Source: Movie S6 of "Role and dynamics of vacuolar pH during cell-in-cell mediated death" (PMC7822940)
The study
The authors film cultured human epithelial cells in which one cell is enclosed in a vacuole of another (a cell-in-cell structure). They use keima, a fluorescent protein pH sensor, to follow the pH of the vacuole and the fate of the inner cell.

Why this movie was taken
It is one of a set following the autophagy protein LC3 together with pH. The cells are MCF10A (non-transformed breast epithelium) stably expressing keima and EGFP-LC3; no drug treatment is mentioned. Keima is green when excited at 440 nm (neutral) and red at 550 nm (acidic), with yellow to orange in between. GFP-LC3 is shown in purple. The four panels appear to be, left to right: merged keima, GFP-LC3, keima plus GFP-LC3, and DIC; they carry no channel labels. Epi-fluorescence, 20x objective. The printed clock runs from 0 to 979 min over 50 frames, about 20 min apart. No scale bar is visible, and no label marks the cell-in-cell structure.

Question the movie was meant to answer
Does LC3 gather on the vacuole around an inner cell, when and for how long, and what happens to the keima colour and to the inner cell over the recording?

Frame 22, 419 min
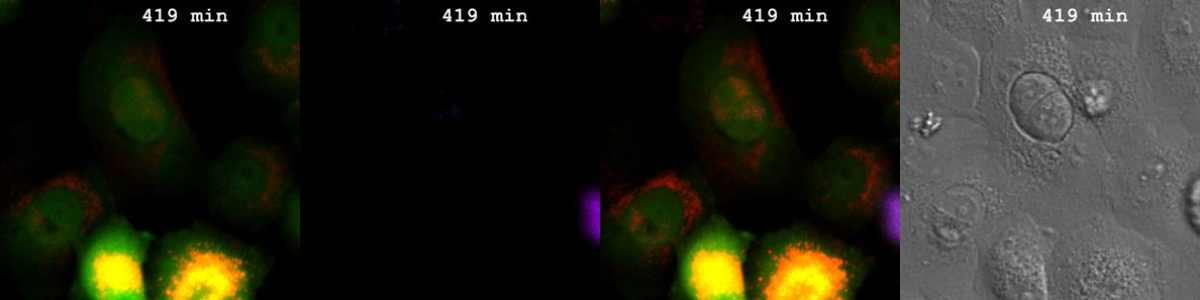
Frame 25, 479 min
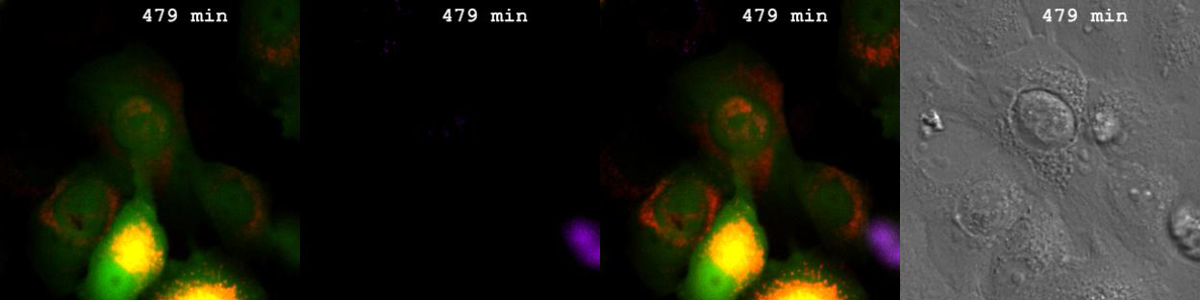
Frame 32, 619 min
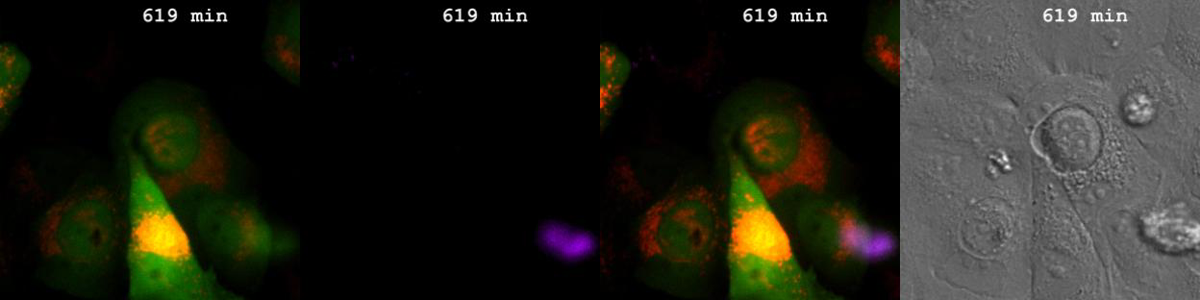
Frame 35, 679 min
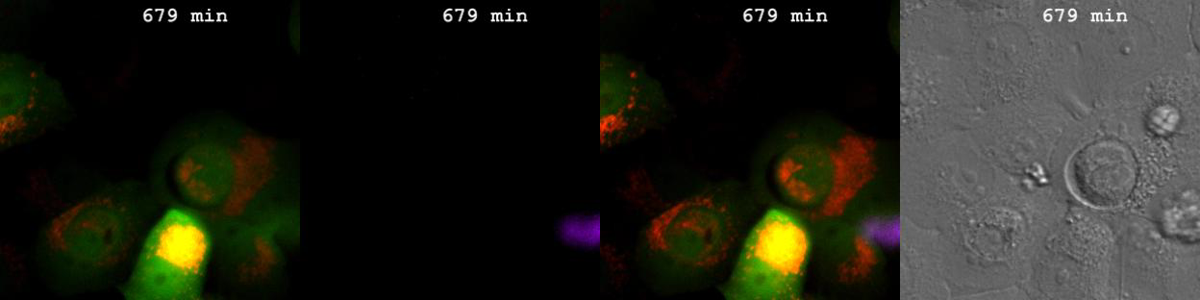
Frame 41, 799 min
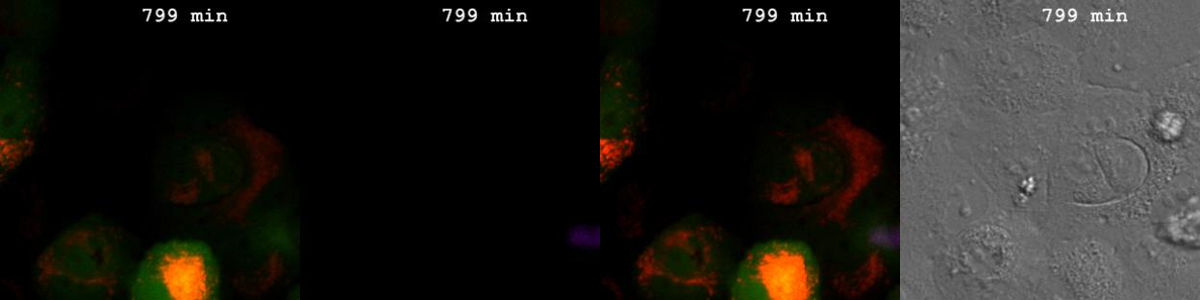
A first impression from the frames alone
The vacuole lumen appears to swell, crenate and recover more than once before release. Seen: a smooth keima-poor crescent (459-519 min) gives way to a dark, scalloped border at 559-599 min, then a smooth and wider crescent at 639-719 min. A second scalloped, nearly lumen-free state at 739 min is followed by partial reopening at 779 min. The notes treat these as separate events, but their borders look alike. Inference: the vacuole may pass through repeated cycles of fluid gain and loss, by ion and water transport, leak and reseal, or contraction of the host or inner cells. The first cycle did not release the inner cells, so crenation alone would not commit the vacuole to release.

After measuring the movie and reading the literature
Fluid around swallowed cells breaks up, then re-forms
In one cell that had swallowed two others, the edge of the fluid gap around the swallowed cells twice changed from smooth to a ring of small pockets and back to smooth, about 160 minutes apart, before the swallowed cells flattened out and seemed to get free.

A living cell that has swallowed others keeps them in a vacuole with a thin fluid gap. The first reader saw that gap swell, crenate and recover more than once. The tests that would settle fluid gain and loss, 3D volume and a trapped dye, cannot be run on this single-plane movie.

What is seen, in one vacuole: DIC shows a smooth crescent at 459 min, a thinner one at 519, a notched rim at 539-559, lobes at 579-599, one lobe at 619 and a smooth widening crescent to 719; the rim is abruptly scalloped at 739-760 and smooth again, but small, at 779. Keima agrees: the lobes are keima-negative pockets outside the bright inner cells, so inner-cell blebs are unlikely. Sharpness is steady and no frames repeat.

Scalloped is not empty. Segmented area is 20 px at 519 min and 633-720 at 579-599, split among pockets; one pocket then grows from 161 to 858-970 px by 699-719; area falls to 710 and 497 at 739-760. A second measure agrees that the gap grows after 619 and shrinks after 719, but finds almost no change from 519 to 619 (2.35 to 3.41 px). So the early 'opening' is weak, and simple redistribution of fluid remains a serious rival. Vesicles apart from the rim at 760 suggest break-up with loss in the second episode; that is inference. The first episode did not release the inner cells. That the second led to release is only a sequence in time: cells flatten at 799-839.

Movie S3 shows one smooth-scalloped-smooth sequence (75-125 min scalloped), with later inner-cell death. So scalloping is not specific to live release. No other movie showed two episodes (0 of 5), but three were only sampled.

The paper prints one scalloped vacuole, Fig. 3A at 579', labelled 'Internalization'; the passages, plots and legends I looked at treat LC3 and pH, not lumen shape. The nearest physical match opened is blistering, fusion and healing of adhered vesicles under osmotic shock (PMC10656516). Escape of live inner cells is known (PMC7563411). Papers on entotic-vacuole osmosis and fission were not opened.

Verdict: two episodes of reversible scalloping are confirmed in one vacuole; repeated gain and loss of fluid is possible, about 45%; the mechanism is untested. A membrane marker and trapped dye in 3D at 2-min steps would decide.

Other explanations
1. Focus or display artefact (0.05): against, lobes appear in DIC and keima, and DIC sharpness is steady.
2. Blebs on the inner cells (0.08): blebs would be keima-positive; the lobes are keima-negative and the inner outline stays smooth. For: inner cells are compact in those frames (about 2500 px).
3. Constant volume, with fluid redistributed round the cells or out of plane (0.4): for, pocketed circumference rises as the crescent narrows (0.38 to 0.57-0.67), scalloped frames are not lumen-free, and the radial gap barely changes over 519-619. Against, gap and area both grow over 619-719. Needs 3D; could not be run.
4. Fusion of host macropinosomes or endosomes supplying fluid (0.25 for episode 1): for, a bead-like chain at 599 becomes one lobe at 619. Against, pockets adjoin the inner cell from the first, and a notched rim precedes them.
5. Osmotic shrinkage and recovery, the reader's crenation (0.25 for episode 2): fits 719-739; episode 1 fits poorly, since neither measure falls during scalloping.
6. Actomyosin squeezing (0.2): not testable here.
7. Leak and reseal (0.15): no tracer; no colour step in the inner cells by eye, not measured.
These overlap and do not sum to one.

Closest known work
Nearest opened: PMC7822940 (source; figures and passages): displays one scalloped vacuole in Fig. 3A without comment. Left as new: that it resolves, that it occurred twice in one vacuole with live inner cells, and its measurement.
PMC10656516 (opened, passages): adhered lipid vesicles under osmotic shock form blisters that fuse or collapse, and the adhesion heals; similar in look and order to episode 1, but artificial membranes and seconds to minutes.
PMC7563411 (opened, passages): review; inner cells can divide in, or escape alive from, the host; nothing found on lumen cycles.
PMC8445475 (abstract only): theory of microlumens coarsening into one cavity; not cell-in-cell.
PMC9630563 (search opening only): macropinosomes fragment into tubules and vesicles; different compartment.
Not opened: Florey 2015 (osmotic imbalance and LC3) and the entotic-vacuole fission and PIKfyve papers, known only through the source's citations; they may show similar vacuoles.

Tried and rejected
Focus drift, splicing, repeated frames: rejected. Inner-cell blebs: disfavoured by keima polarity. 'Scalloped means empty': not supported by either measure. Pocket count as a scallop index: failed, noise specks. LC3 link: none detected in S6; in S3 the clear LC3 ring appears about 155 min, after the scallops, but LC3 gain jumps between S3 frames 16 and 17, so the order is uncertain. The radial measure is biased by the bright neighbour in frames 32-35; its disagreement over 519-619 is kept as evidence against. Searches for cell-in-cell lumen cycling found nothing. Not run: 3D volume, fluid tracer, osmotic shift, myosin inhibition.

